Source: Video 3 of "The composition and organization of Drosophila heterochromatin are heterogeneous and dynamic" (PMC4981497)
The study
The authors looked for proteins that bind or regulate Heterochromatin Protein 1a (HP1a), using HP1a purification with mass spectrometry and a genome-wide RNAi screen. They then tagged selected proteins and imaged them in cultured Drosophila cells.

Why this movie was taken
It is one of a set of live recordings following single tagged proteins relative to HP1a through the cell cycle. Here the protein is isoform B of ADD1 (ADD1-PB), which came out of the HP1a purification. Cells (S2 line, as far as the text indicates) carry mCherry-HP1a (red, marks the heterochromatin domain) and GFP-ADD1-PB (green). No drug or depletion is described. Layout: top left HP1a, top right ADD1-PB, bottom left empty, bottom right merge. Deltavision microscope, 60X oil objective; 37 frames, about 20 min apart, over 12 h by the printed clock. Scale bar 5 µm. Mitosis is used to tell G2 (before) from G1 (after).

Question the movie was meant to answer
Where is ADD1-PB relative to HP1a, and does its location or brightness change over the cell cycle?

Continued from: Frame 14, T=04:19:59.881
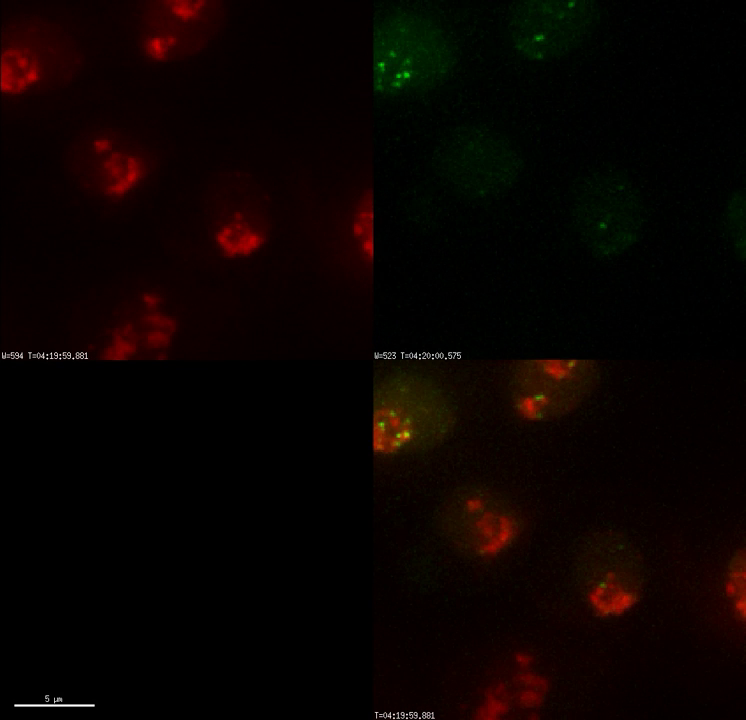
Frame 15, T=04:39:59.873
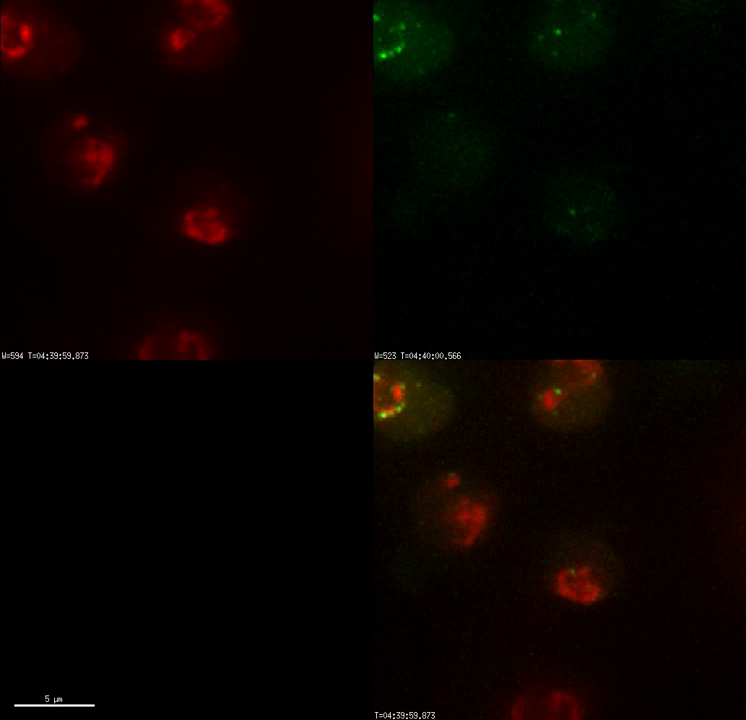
Both daughters remain in G1 with little overall change, but the upper one's heterochromatin is now more clearly in two parts. Its HP1a clump still stands about 2 µm from the lobed main domain, so at least one pericentromeric region is probably unfused about 3 h after division. This supports the correction made at 04:20.

That clump now carries a faint ADD1-PB focus at its outer edge, so its earlier lack of signal was probably partly focal depth or weak occupancy, not proof that it has no binding site. In the lower daughter, HP1a forms a ring around an HP1a-poor space, and the brightest ADD1-PB focus remains at the ring's nucleoplasmic side, as expected of a stable border site.

In the brighter undivided neighbour at the field's corner, ADD1-PB foci now line the outer border of an HP1a ring like beads, where before they looked scattered. Nuclear turning probably exposed a peripheral arrangement already present. That nucleus has continued to gain ADD1-PB, foci and diffuse pool alike, while both daughters stay at about half their 02:00 level. ADD1-PB abundance is therefore moving in opposite directions in divided and undivided cells, which fits cell-cycle control, although the neighbour's stage is unknown.

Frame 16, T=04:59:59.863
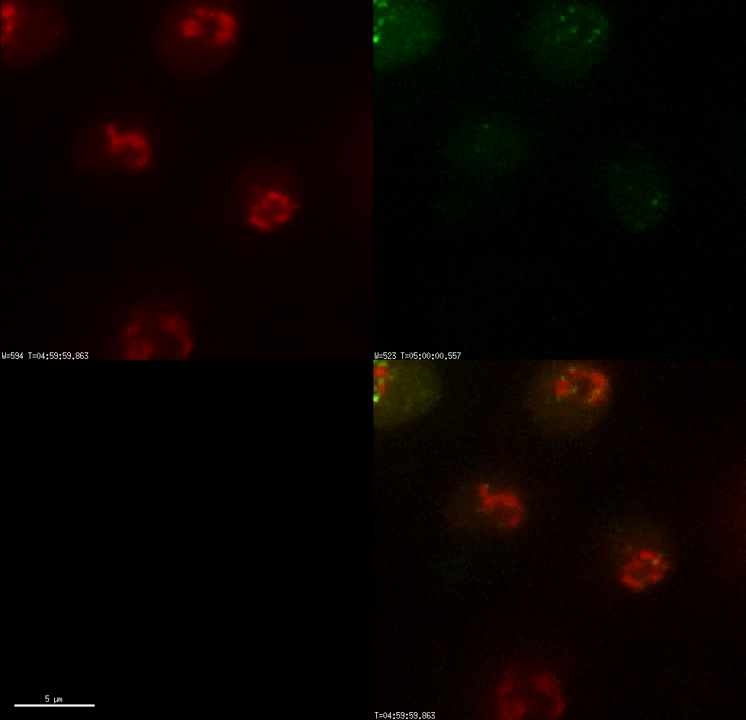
Both daughters remain in G1, and the upper one's outlying pericentromeric region is again in contact with the main domain. Its HP1a clump, about 2 µm away at 04:40, now forms the tip of a short arm on a hook-shaped domain. The link could be real association through HP1a bridging or overlap after the nucleus turned, and given the earlier joining and parting I read it as flexible contact, not completed fusion. A faint ADD1-PB focus still sits at the arm's tip, which suggests that the clump carries its own binding site and that this is the same region.

The undivided upper neighbour shows a similar change: its separate HP1a clump now belongs to an arch around an HP1a-poor space, with about half a dozen ADD1-PB foci along its edges. Such joining is therefore not specific to G1. The lower daughter's brightest ADD1-PB focus now lies on the HP1a ring itself, probably carried there by nuclear turning. Both daughters are now at about half their 02:00 ADD1-PB and again nearly equal, so the fall seen since early G1 has continued to this point in step. HP1a stays assembled throughout, so the heterochromatin itself has not been lost.

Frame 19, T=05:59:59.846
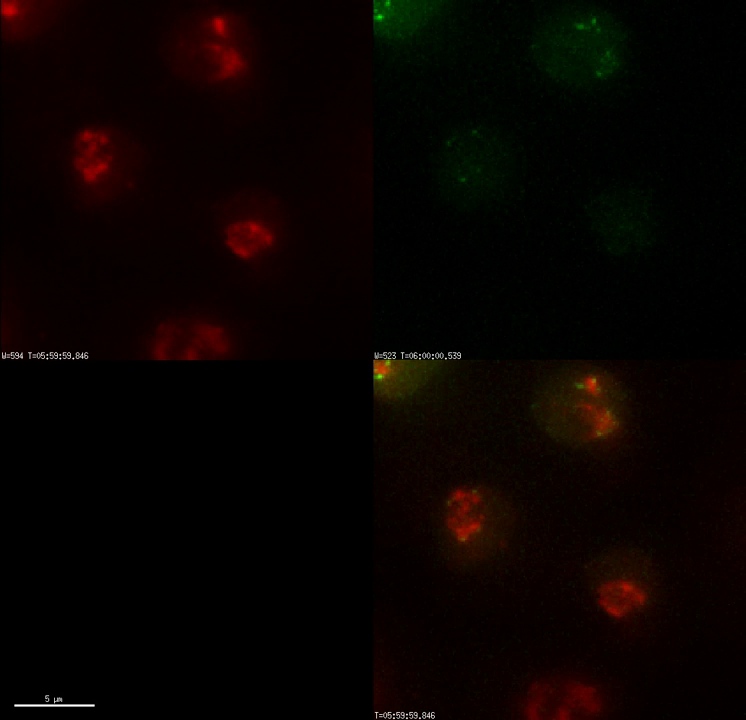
The daughters are still in interphase with heterochromatin assembled. They are over 4 h past division, so G1 is likely, but without a replication marker early S phase cannot be excluded. The upper daughter's HP1a hook passed through an arch-like form into a denser, elongated mass along one side of its nucleus. Its outlying arm is no longer distinct, which fits closer association of pericentromeric regions or a turned nucleus. About three ADD1-PB foci now sit around that mass's edges, again marking border sites.

The lower daughter shows the reverse: its long-followed ADD1-PB focus faded from view and only a diffuse pool remains, while HP1a stays compact. HP1a density therefore does not predict visible ADD1-PB foci, though the site may simply lie out of focus. The sisters differ in foci more than in total: the upper nucleus has stopped losing ADD1-PB and regained a little, while the lower stays near its minimum, both far below 02:00. A shared decline followed by slightly different recovery times would fit. The undivided neighbour's HP1a is again in two masses, both flanked by brighter ADD1-PB foci, so its joining at 05:00 was not lasting fusion; its nuclear ADD1-PB is also rising.

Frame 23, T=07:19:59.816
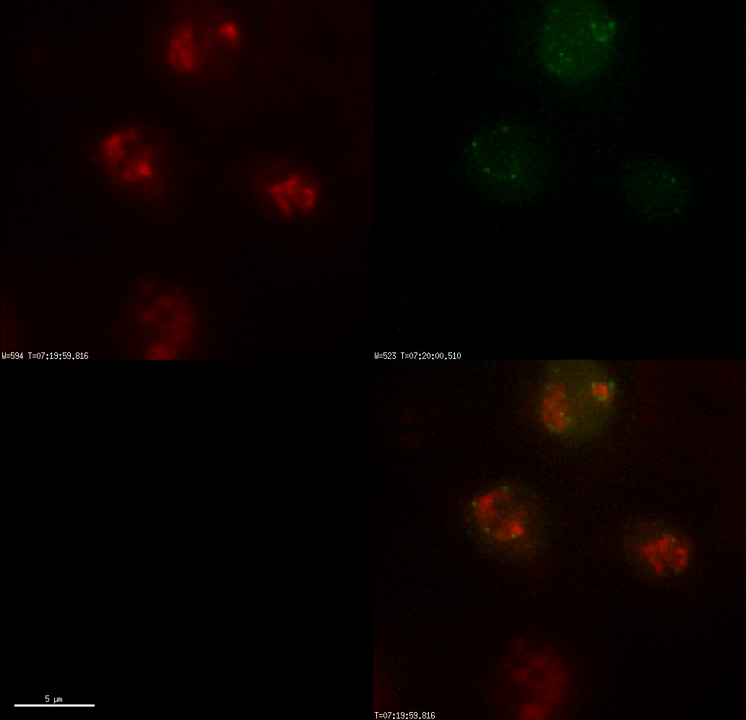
Both daughters remain in interphase, about 6 h after division, and ADD1-PB foci are visible again in both. In the lower daughter only the diffuse pool showed through 06:40; then a focus appeared at the edge of its HP1a domain at 07:00, and small foci lie along that edge now. Its total ADD1-PB has not risen, so a turned nucleus bringing sites back into focus is the simplest explanation, although redistribution onto chromatin is possible.

The upper daughter's HP1a mass has opened into a broken ring around an HP1a-poor space, so the dense mass at 06:00 was probably partly a viewing angle. About four ADD1-PB foci are spaced around its outer border, strengthening the case for peripheral sites. Its total nuclear ADD1-PB has climbed by about a quarter since 06:00, so recovery is under way in this sister.

In the undivided neighbour, the small HP1a clump approached the larger mass and parted again, with ADD1-PB foci beside it throughout. This binding pattern thus survives nuclear rearrangement. That neighbour is now at least twice as bright as either daughter, yet at 02:00 it was slightly dimmer than both. The daughters' dimness therefore developed after division, which supports a G1 effect.

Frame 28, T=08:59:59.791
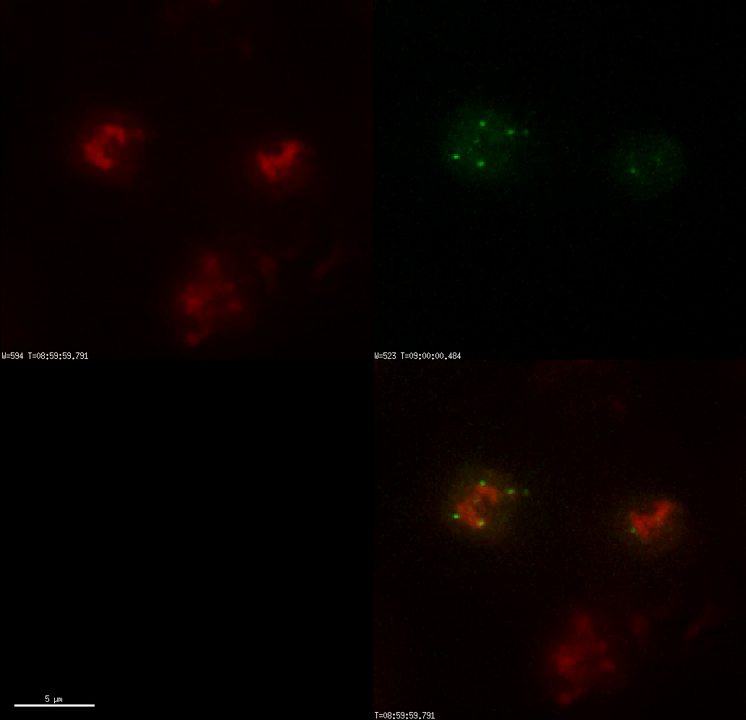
The sisters remain in interphase, about 7.5 h after division, and the upper one now concentrates ADD1-PB much more strongly. Its foci formed a beaded row by 08:00, sharpened through 08:40, and about five bright ones now stand out around its broken HP1a ring. Two lie beyond the main domain near the nuclear margin, one on a faint HP1a clump, perhaps a pericentromeric region outside the main cluster.

ADD1-PB is probably accumulating as the cell progresses, possibly into S phase: the diffuse nuclear pool and the total rise along with the foci, by about half since 07:20, which better focus alone would not easily give. HP1a stays level. The lower sister's HP1a has become a hooked bar, with one clear ADD1-PB focus at the bar's edge, and its total has also begun to rise, by roughly a quarter. Both sisters are therefore recovering, the upper earlier and faster, which fits a shared cell-cycle trend with unequal timing or expression.

The undivided neighbour has left view, removing that comparison. A faint round body overlapped the upper nucleus around 08:20, possibly another cell out of focus, but that nucleus's HP1a level held and its ADD1-PB rose smoothly, so it is very likely the same sister.

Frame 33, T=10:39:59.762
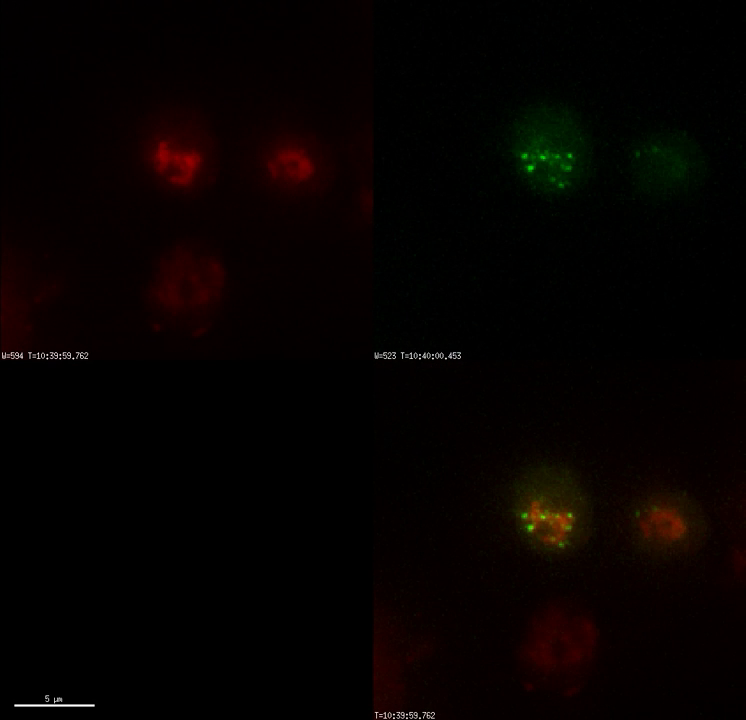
The upper sister keeps building up ADD1-PB at heterochromatin, now about 9 h after division. Its foci rose from about five to about ten, remaining bright through repeated rearrangements of the HP1a domain. A lucky focal plane is therefore a weaker explanation than at 09:00, and more protein is likelier: the total is up by more than half since then, and the diffuse nuclear pool is clearly stronger, so the foci are not simply draining it. HP1a shows no matching rise, which fits a change in ADD1-PB supply or its binding sites.

The foci still rim and stud the HP1a domain, now partly as a row across it. The two outlying foci seen at 09:00 are no longer isolated, through either clustering or nuclear turning.

The focus count approaches the mother's before division, although the total is still well under half of hers, consistent with recovery during interphase, possibly in S or G2. The lower sister, whose HP1a now forms a ring, shows only faint foci at its border after one brighter focus at 10:20, yet its diffuse pool and total have also risen, by about a third. The sisters thus change in the same direction by different amounts; unequal expression or cell-cycle asynchrony could explain the gap.

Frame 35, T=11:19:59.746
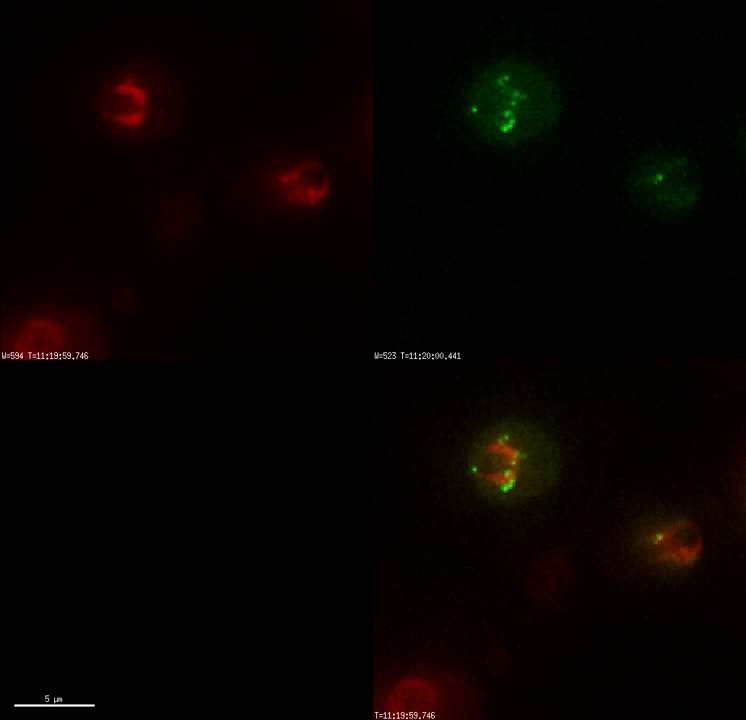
Both sisters remain in interphase, about 10 h after division, and the upper one still holds ADD1-PB strongly at heterochromatin. Its roughly ten bright foci are no longer increasing clearly, and its total rises only slightly more, so accumulation is slowing. Its diffuse nuclear pool now spans nearly 6 µm instead of about 5, which fits nuclear growth toward S or G2, though a wider optical section could look the same. HP1a shows no prophase-like dispersal.

Its HP1a has turned or rearranged into a C around an HP1a-poor space. ADD1-PB foci border and stud the C, with one alone near the nuclear margin. The HP1a-poor space may be the nucleolus; in flies, rDNA lies within heterochromatin.

The lower sister's HP1a likewise curves around such a space, and a brighter pair of ADD1-PB foci now marks one HP1a-rich tip, after two faint ones at 11:00. Its total ADD1-PB has also risen by about a quarter since 10:40, to roughly twice its minimum, so its sites and its pool are recovering together. It remains dimmer than its sister, but both have followed the same course of decline and recovery, the lower one later and less strongly.

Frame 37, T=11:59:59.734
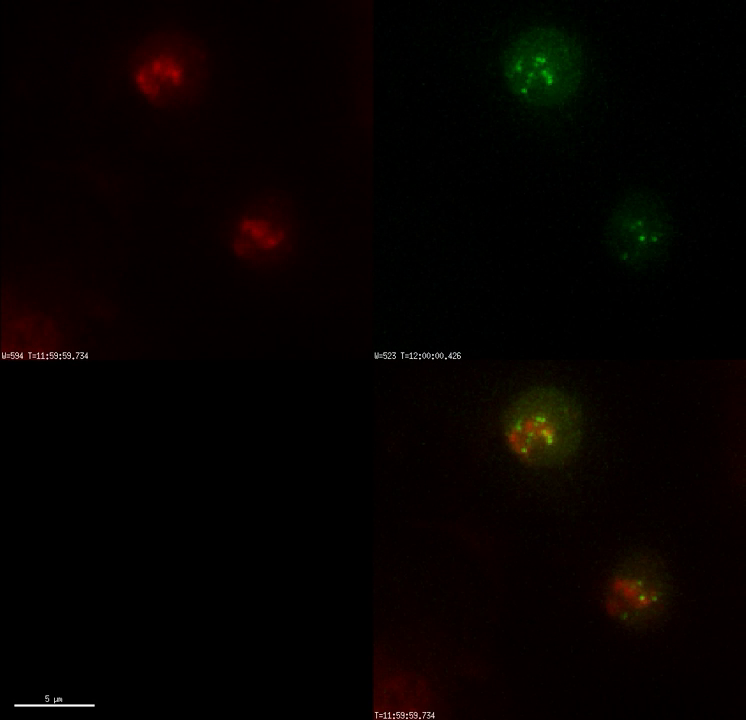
Both sisters end the recording in interphase, nearly 10.5 h after division, and the lower one now shows more ADD1-PB sites. Its two foci became four or five by 11:40, and about that number remain beside and on its HP1a, which has gone from a ring to a lobed bar. Its total nuclear ADD1-PB did not rise further over these 40 minutes, so the extra foci are more likely protein moving onto chromatin, or sites exposed as the nucleus turned, than new supply.

The upper sister keeps about ten bright foci bordering and studding its HP1a while that domain closes into a ring and then becomes a lobed arch, so binding sites move with the chromatin. Its total has levelled off too. Its nucleus is back near 5 µm across, so the growth I suggested at 11:20 is not supported, and both nuclei are still smaller than the mother's before division.

ADD1-PB thus marks subregions of the HP1a domain and mostly disperses in mitosis. It falls by about half in both daughters over the first hours of G1 and then recovers, about fourfold from its minimum in the upper nucleus and twofold in the lower, while HP1a stays nearly level. This fits strengthening toward G2, but neither sister divides again, so that stage remains unproven.

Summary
HP1a builds pericentromeric heterochromatin into a lobed domain, and ADD1-PB binds selected sites in and around it. At 00:00 the mother cell carried a dozen or more ADD1-PB foci. Its HP1a clumps had separated by 00:20, and both proteins were dispersed through a rounded cell at 01:00, with total ADD1-PB nearly conserved, consistent with mitotic release after nuclear envelope breakdown. At 01:20 ADD1-PB marked two separating chromatin patches while HP1a was still mostly diffuse. HP1a clumps had returned in both daughters by 01:40, and ADD1-PB foci were sharper by 02:00. Nuclear ADD1-PB then fell by about half in both daughters, in step, until about 05:00, while HP1a stayed assembled and undivided neighbours brightened. HP1a domains repeatedly changed shape, through nuclear turning or flexible contacts. ADD1-PB rose again from about 06:00 in the upper nucleus, to about ten bright foci by 10:40, and from about 08:00 in the lower, which showed four or five foci by 11:40. Neither divided again by 12:00.

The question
The location is clear: ADD1-PB forms foci within and along the borders of the HP1a domain, with a few apart from it, and does not fill it evenly (00:00, 02:00, 12:00). It does change over the cell cycle: it is bright and multifocal before division (G2), disperses in mitosis (01:00), returns dimmer, declines through early G1 in both sisters (02:00–05:00), then recovers (06:00–12:00). HP1a does not follow this course, and neighbours that brighten meanwhile argue against bleaching. The recovery is unequal, only one ADD1-PB-bright division was followed, and no second mitosis or replication marker confirms the later stages. The upper nucleus was probably followed without a switch, because its signal rose smoothly.

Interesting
1. ADD1-PB occupies subregions, often HP1a borders, through many rearrangements. It may recognise particular repeats or a local histone state; in other work the fly ADD domain prefers H3K9me3 (PMC4249797), which alone would not explain why so much HP1a-rich chromatin lacks foci. I am confident of the pattern, not the cause. Combine satellite DNA FISH with ADD1-PB imaging, ADD-domain mutants and HP1a depletion.

2. ADD1-PB marked segregating chromatin at 01:20, before distinct HP1a domains returned, and HP1a lay along the axis between the patches instead. ADD1-PB may be partly retained, or reload early without much HP1a. Confidence is moderate to low, from one division and few frames. Image mitosis every minute in full z-stacks with a histone marker, with and without HP1a depletion.

3. Nuclear ADD1-PB fell in parallel in the two sisters and then rose, about fourfold in the upper and twofold in the lower, without a matching HP1a rise. This suggests cell-cycle control of its supply or stability, with unequal timing or expression between sisters; a transgene effect is possible. I am confident of the fall and rise, less of the stage. Track many sister pairs with summed z-stacks, a PCNA marker and endogenously tagged ADD1-PB, and measure protein turnover in G1.

